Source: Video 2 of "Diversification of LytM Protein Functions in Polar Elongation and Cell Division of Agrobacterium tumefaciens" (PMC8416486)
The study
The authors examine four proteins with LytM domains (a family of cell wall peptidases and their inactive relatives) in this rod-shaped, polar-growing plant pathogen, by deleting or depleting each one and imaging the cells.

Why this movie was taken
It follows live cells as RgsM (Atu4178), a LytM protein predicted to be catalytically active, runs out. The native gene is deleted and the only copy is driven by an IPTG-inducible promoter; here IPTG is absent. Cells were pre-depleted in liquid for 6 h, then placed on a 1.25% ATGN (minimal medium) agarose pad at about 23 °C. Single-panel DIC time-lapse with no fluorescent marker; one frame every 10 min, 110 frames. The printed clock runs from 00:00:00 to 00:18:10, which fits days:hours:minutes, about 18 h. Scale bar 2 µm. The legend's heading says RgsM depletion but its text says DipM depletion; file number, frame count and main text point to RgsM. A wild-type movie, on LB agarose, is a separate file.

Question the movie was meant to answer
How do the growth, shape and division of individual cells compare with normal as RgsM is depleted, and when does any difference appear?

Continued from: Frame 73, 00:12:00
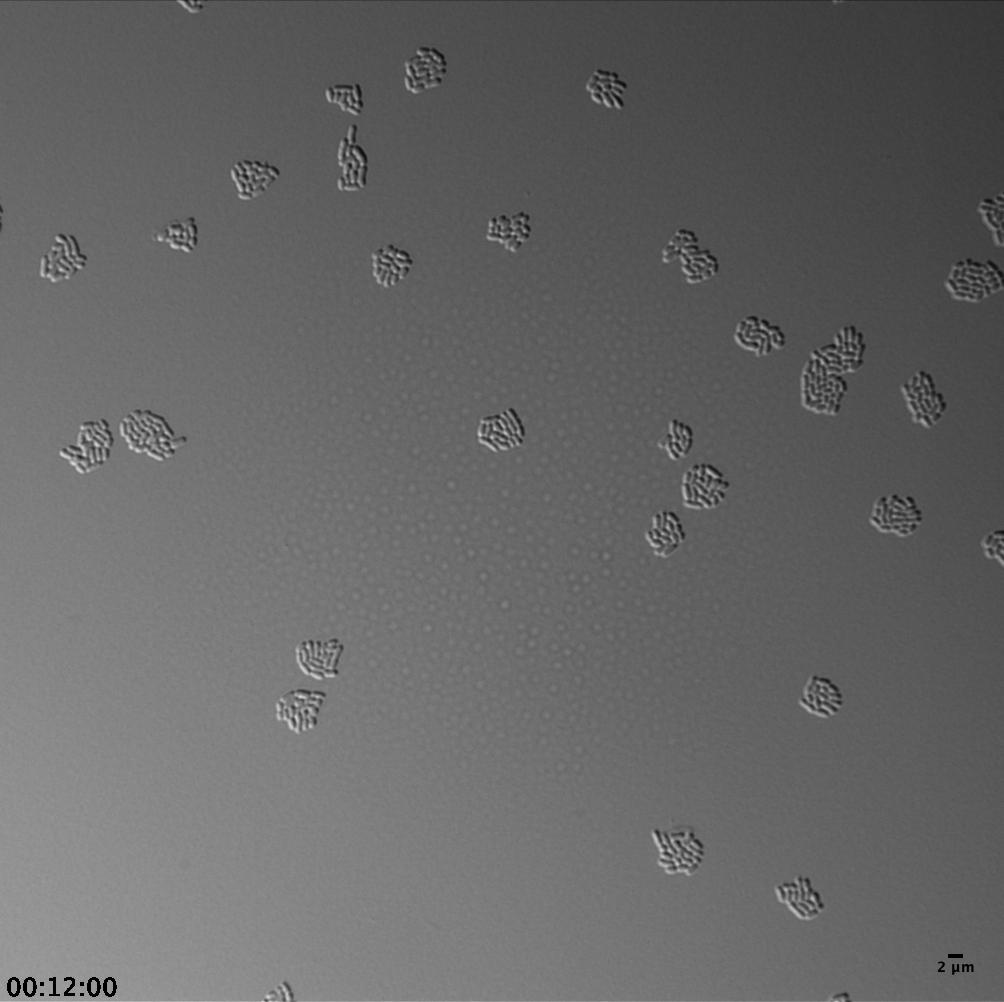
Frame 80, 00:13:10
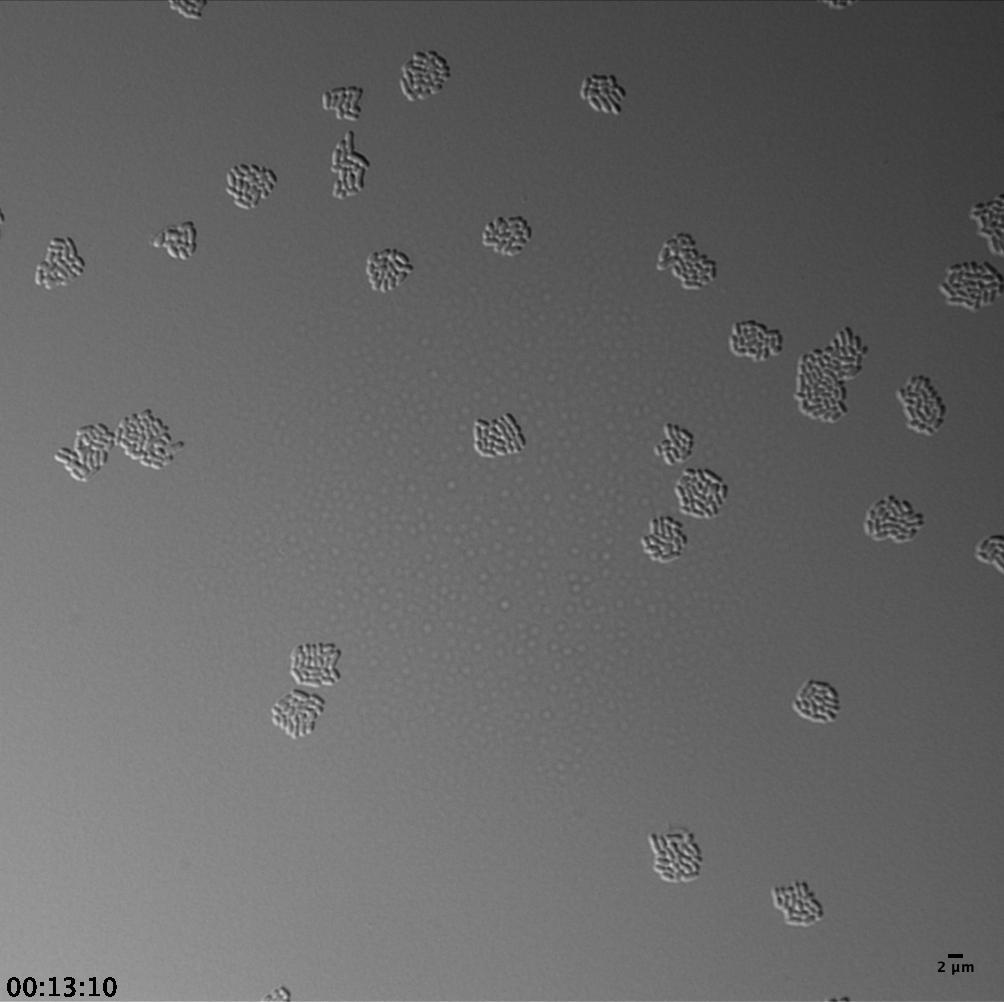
The cells resume growth after the stall, about 19 h after inducer removal. Colonies stay almost still until about 12:10, then recover together to about 3% in area every 10 minutes by 12:30, close to the earlier pace. Over the whole interval they gain about 18 to 22%. A stop and restart shared by every colony points to the surroundings rather than to RgsM, whose loss should not reverse without inducer. The central group loses its polygonal packing as its cells realign into rows, some apparently after dividing.

The two rods that had swung outward from their colonies turn out to be intact: the one in the two-lobed group has joined the outer edge as an elongating rod, and the one on the small colony's flank shows as live rods.

Growth also closes gaps. The two-lobed group's halves press together, the merged colony's lobes join more broadly, and a loose cluster toward the top fills in. Elongating rods pushing on neighbours under agarose would do this without any attraction between cells.

Many cells are short, with a median near 1.5 µm at colony margins, but they are not wider. Frequent septation or weaker elongation could each produce that. No lysis is clear.

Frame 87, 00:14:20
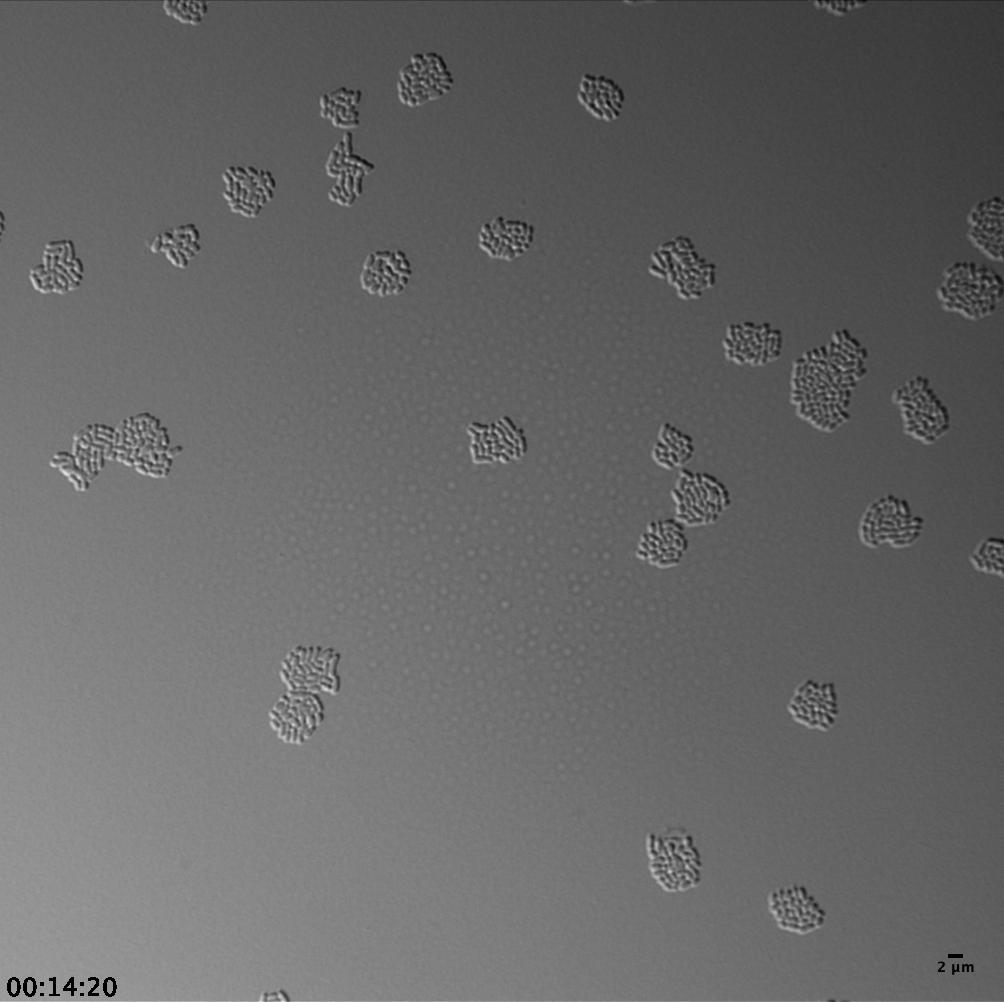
The cells keep elongating and dividing about 20 h after inducer removal, but they now divide at a shorter length. At colony margins, where cells are easiest to resolve, the median falls from about 1.5 to 1.3 µm while width stays near 0.7 µm. The smaller, upper lobe of the merged colony shows this best: its parallel rods give way to shorter cells, mostly between about 13:20 and 14:00, and the notch between the lobes fills. The isolated colony near the top and the one at the lower right also resolve into more, shorter cells. In the round colony right of the central group, rods still look long and lie in curved rows, so recent division explains part of the pattern. Lineages out of step should largely average out, however, so a falling median suggests that less wall is added between divisions. Depletion could do that, but so could slower growth on a minimal pad.

Growth now brings separate colonies together: that round colony meets its neighbours above and below, and the lower-left pair presses into contact. Most colonies gain 20 to 23% in area, a doubling time of about four hours against three at the start. No lysis or obvious bulging is evident.

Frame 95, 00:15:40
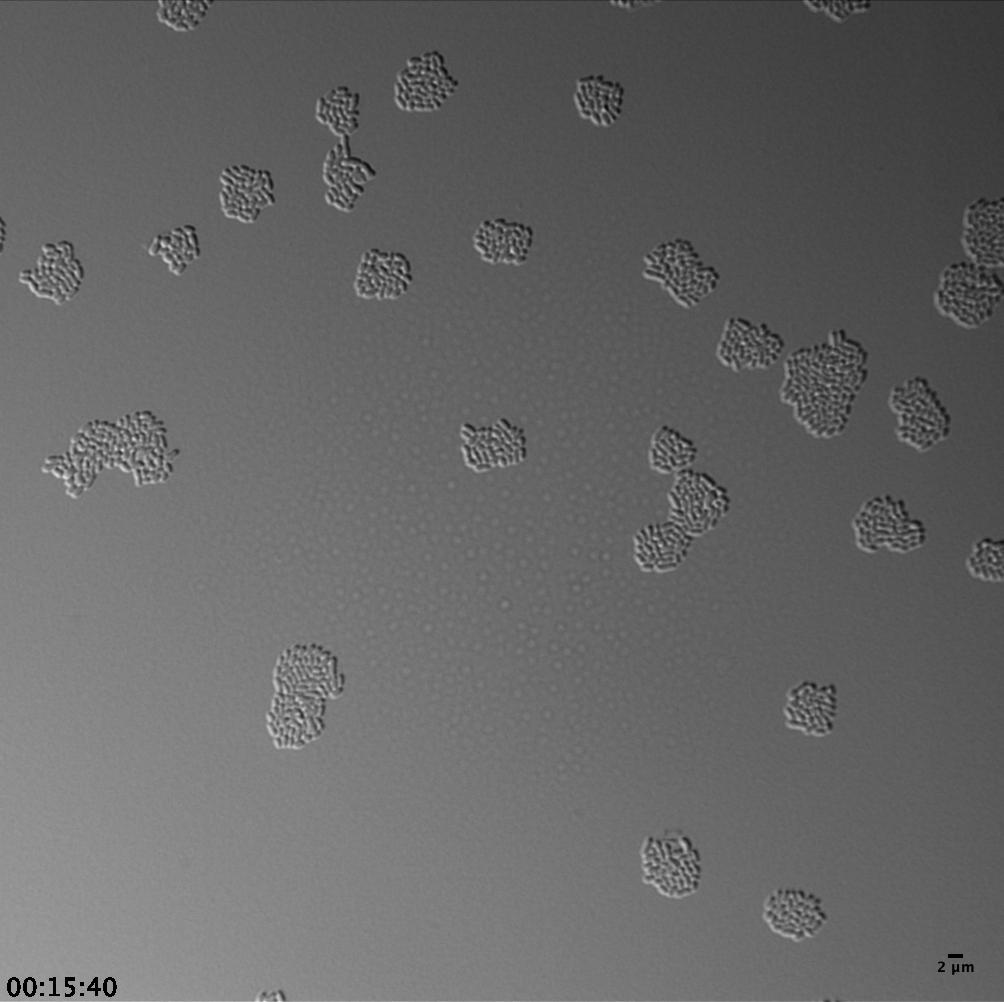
The cells complete another set of divisions almost 22 h after inducer removal, so septation still works. The round colony right of the central group partly bears out the earlier reading: some of its long rods in curved rows divide from about 15:00, as expected if they were late in the cycle, although rows of longer rods remain at 15:40. The same shift occurs in the lower-left pair's upper colony and in the middle of the chain at the left. A parallel set at the edge of the notched colony further right also stays elongated.

Growth fuses the lower-left pair along a broad front and brings the large merged colony almost against its left neighbour. Most colonies gain about 20 to 25% in area, slightly below the 26 to 36% a three- to four-hour doubling predicts. Nutrient limitation, crowding or failing wall growth could each cause a mild slowdown.

Cells at colony margins stay short, with a median near 1.3 µm, but their width has not changed from about 0.7 µm. They look plump because they are shorter, not because they have swollen, so rod diameter is still controlled as far as DIC can resolve it. No bulging or lysis appears.

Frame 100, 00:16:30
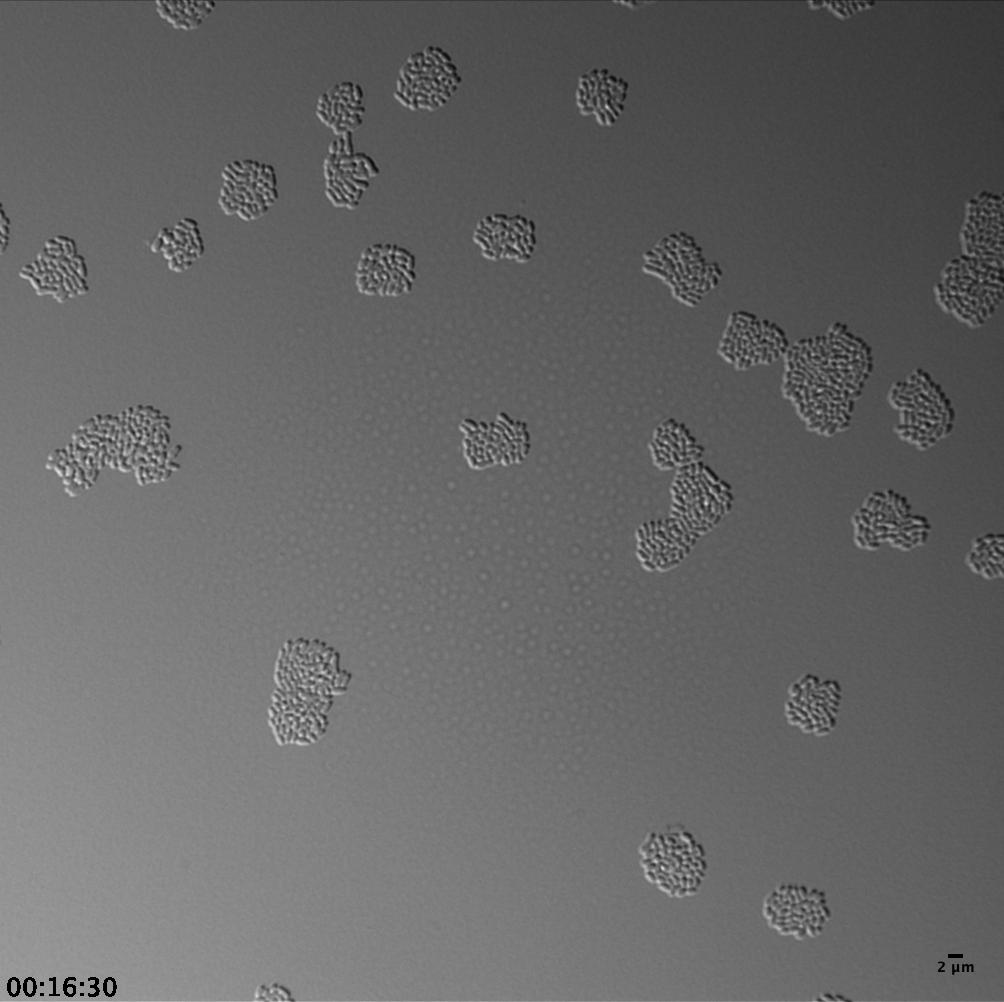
The cells alternate between shortening by division and re-elongating, so about 22.5 h after inducer removal both phases of wall synthesis still operate. In several colonies near the top, cells that looked short and cobbled at 15:40 now form longer rods, in curved rows in the larger colony there. This supports the view that stubby patches partly reflect recent division. The bottom colony shows the opposite phase, with mostly short cells at 16:30 and its upper gap filled.

Growth also pushes cells outward. The large merged colony now touches its left neighbour, the single-rod bridge in the upper-left pair becomes two parallel rods, and a few rods jut from the right flank of the fused lower-left colony.

Most colonies gain very roughly 10 to 15% in area, against 16 to 21% for a three- to four-hour doubling. This again hints at slowing, but it could be outline error, crowding or nutrient limitation. Faint debris beside the bottom colony was already present, and no new lysis or clear bulging appears.

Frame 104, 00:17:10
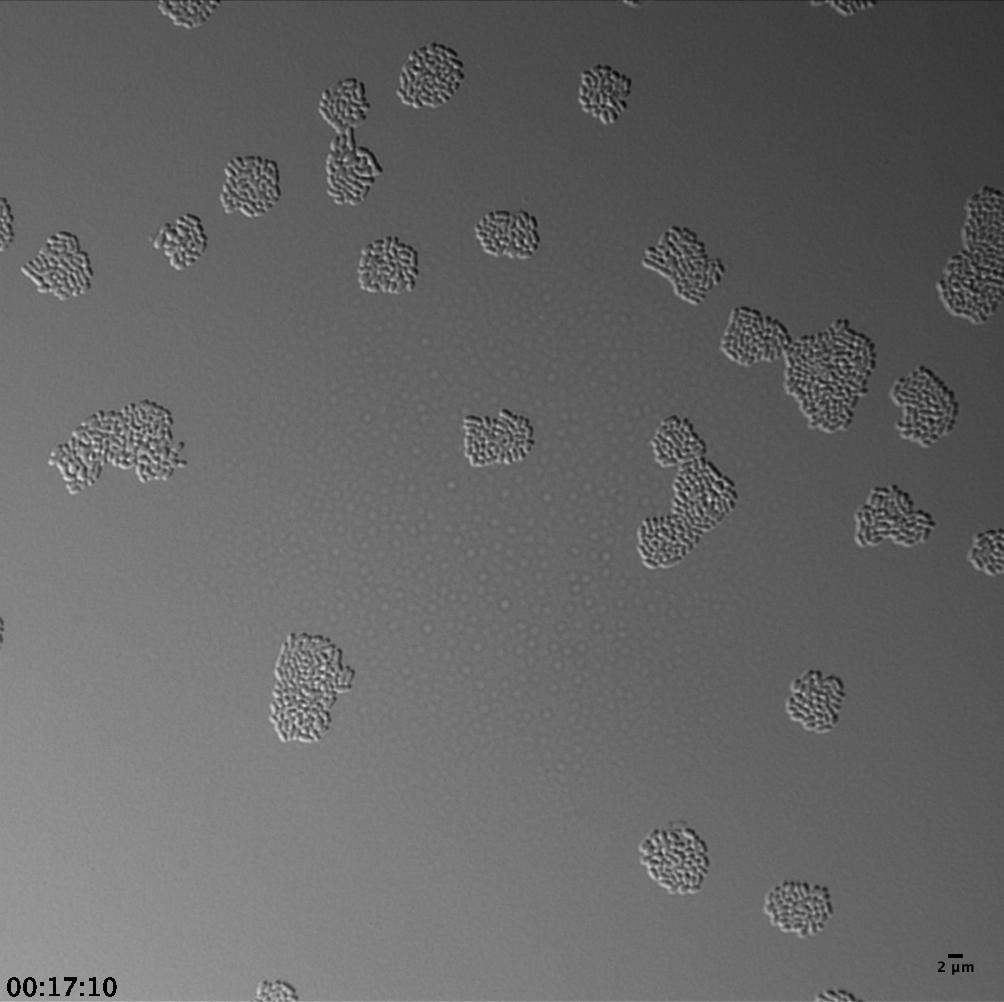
The cells slow their growth sharply and together more than 23 h after inducer removal. Colony expansion drops from about 2% to 0.6% every 10 minutes between 16:40 and 17:10, and cells shift less against their neighbours. Over the whole 40 minutes most colonies gain only about 4 to 6% in area, against 12 to 17% for a three- to four-hour doubling. All the measurable colonies take part, small isolated ones as much as large merged ones. A shared limit, such as temperature, oxygen or nutrients, explains such synchrony more easily than crowding or lineage-by-lineage loss of RgsM, though a cell wall defect that has matured everywhere cannot be excluded.

A little division continues: in the fan-shaped colony near the top, some long rods at its left flank resolve into shorter cells, while its inner rods remain long and parallel. In the lower colony of the bridged pair, one inner rod tilts into a broad oval from 16:40. It is probably being squeezed round or upward by its neighbours, although swelling is possible.

The bridged pair's lobes draw slightly closer, and the lobes of the small colony below the notched one broaden into the cleft between them. No lysis is clear.

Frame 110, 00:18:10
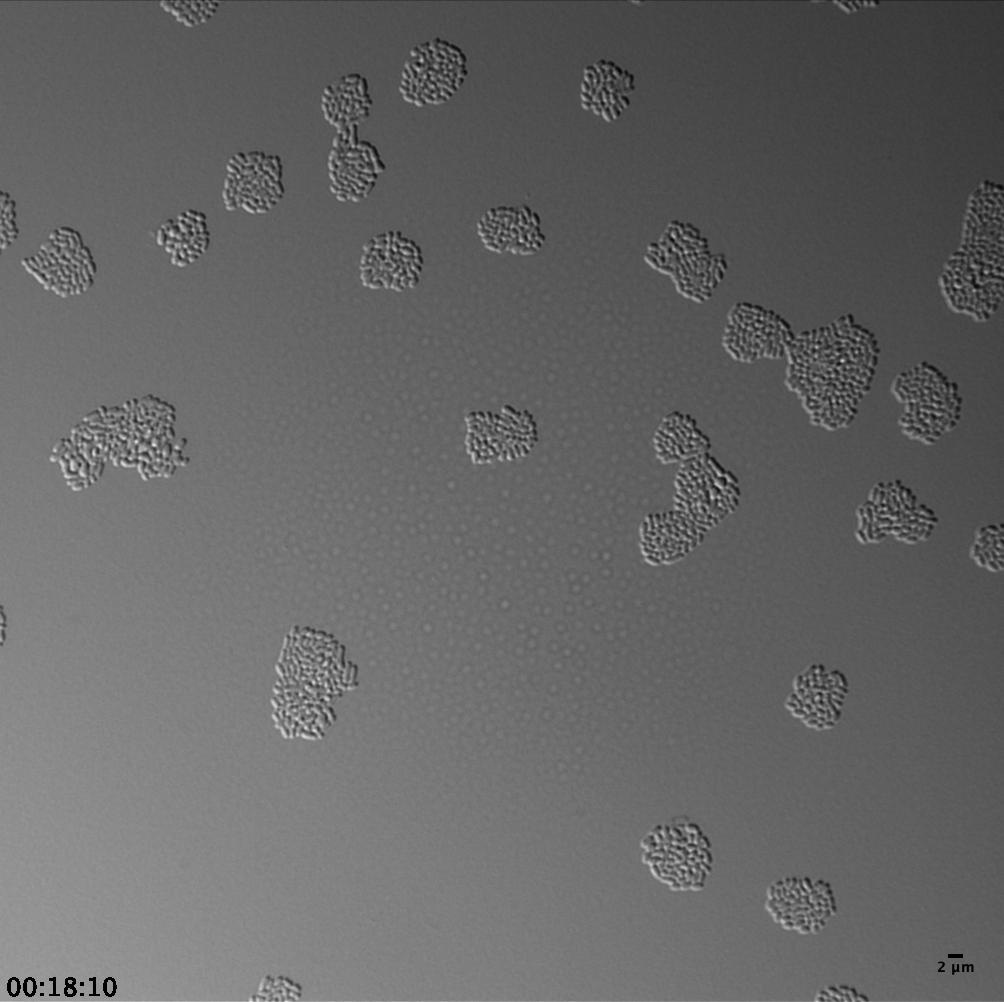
The cells have almost stopped enlarging, about 24 h after inducer removal. Most colonies gain only about 4 to 6% in area over this hour, against the 19 to 26% that a three- to four-hour doubling predicts, and the rate stays near 0.8% every 10 minutes throughout. Small isolated colonies slow as much as large merged ones, which argues against local crowding. Wild-type cells on LB also slow late in their own movie, from about 6.5% to 2% every 10 minutes, so a late slowdown alone does not identify RgsM loss. Cells tilting or stacking out of the focal plane, suggested by bright spots inside the dense colonies, could hide some growth.

Some septation still finishes: the fan-shaped colony resolves longer rods into shorter cells. Across the field, however, median length at colony margins hardly changes, at about 1.25 µm, so division too has probably slowed. In the bridged pair, the tilted inner rod lies flat again by 17:30 and looks intact.

The cells end about 40% shorter than at the start but no wider, at roughly 0.7 µm. Weakened polar elongation with continuing division would produce that, as would slow growth on a depleting pad. No lysis or bulging is clear.

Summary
*Agrobacterium* elongates by adding peptidoglycan at its new pole, then moves synthesis to midcell to divide. This is known from other work; DIC cannot show the insertion sites. RgsM probably opens the mesh for new material, so dilution of the protein should eventually impair wall growth. At 00:00 the pre-depleted cells are scattered, fairly even rods about 2 µm long. They double roughly every three hours: most single rods are pairs by 04:50, and compact microcolonies follow by 12:00. Daughters pivot and slide alongside each other, and colonies later merge. One cell clearly lyses, between 06:50 and 07:00. All colonies stop growing together from about 11:40 to 12:10, then recover. Doubling lengthens to about four hours by 14:20, and from about 16:40 growth falls in every colony to under 1% every 10 minutes. Cells at colony margins shorten from about 1.6 µm at 10:50 to 1.3 µm at 14:20 and 1.25 µm at the end, without widening. No swelling, branching or mass lysis appears.

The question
Partly. Growth, shape and division look ordinary through about 10:50 (nearly 17 h after inducer removal), and colonies grow about 24-fold in area, or 4.6 doublings, without inducer. At that point, after a similar number of doublings as the wild type shows by 07:00 on LB, marginal cells are alike in length (about 1.6 against 1.7 µm) and width. The candidate difference comes later: cells become shorter, clearest by 14:20, while still dividing. This would fit elongation weakening before septation. It does not establish it, because the wild-type movie ends at smaller colonies on richer medium and slow growth could also shorten cells. The late slowdown is not specific either: it is synchronous, and the wild type slows too. RgsM level is not shown. The labelling conflict leans toward RgsM, because the separate DipM-depletion movie, on LB, shows swollen, irregular and branched cells that are absent here.

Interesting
1. The cells shorten without widening, and do so before growth falls sharply. Depleting the polar synthase PBP1a in this species also shortens cells while growth is at first maintained, then growth declines, although those cells widen (PMC8546619). Loss of RgsM could shorten the elongation phase in the same way. Confidence is moderate for the shortening, low for the cause. Test with fluorescent D-amino acid pulses and segmented lengths, with and without IPTG, in matched medium under perfusion.

2. Every colony pauses at about 11:40 and slows again at about 16:40, whatever its size. The first pause reverses without inducer, so a shared change in temperature, oxygen or nutrients is likelier than protein loss. Confidence is high for the synchrony, low for the trigger. Test by logging stage temperature and imaging wild type and depletion strain on the same pad.

3. Growth persists through roughly 25-fold dilution, ignoring pre-depletion and turnover, with only one clear lysis. In *Sinorhizobium meliloti*, by contrast, cells depleted of RgsM for 24 h lose rod shape, and 99% fail to divide on pads without inducer (PMC6107284). Promoter leak, protein stability or overlapping endopeptidases could buffer the loss here. Confidence is high in the persistence, low in the explanation. Test with timed immunoblots, tighter depletion and combined hydrolase mutants.

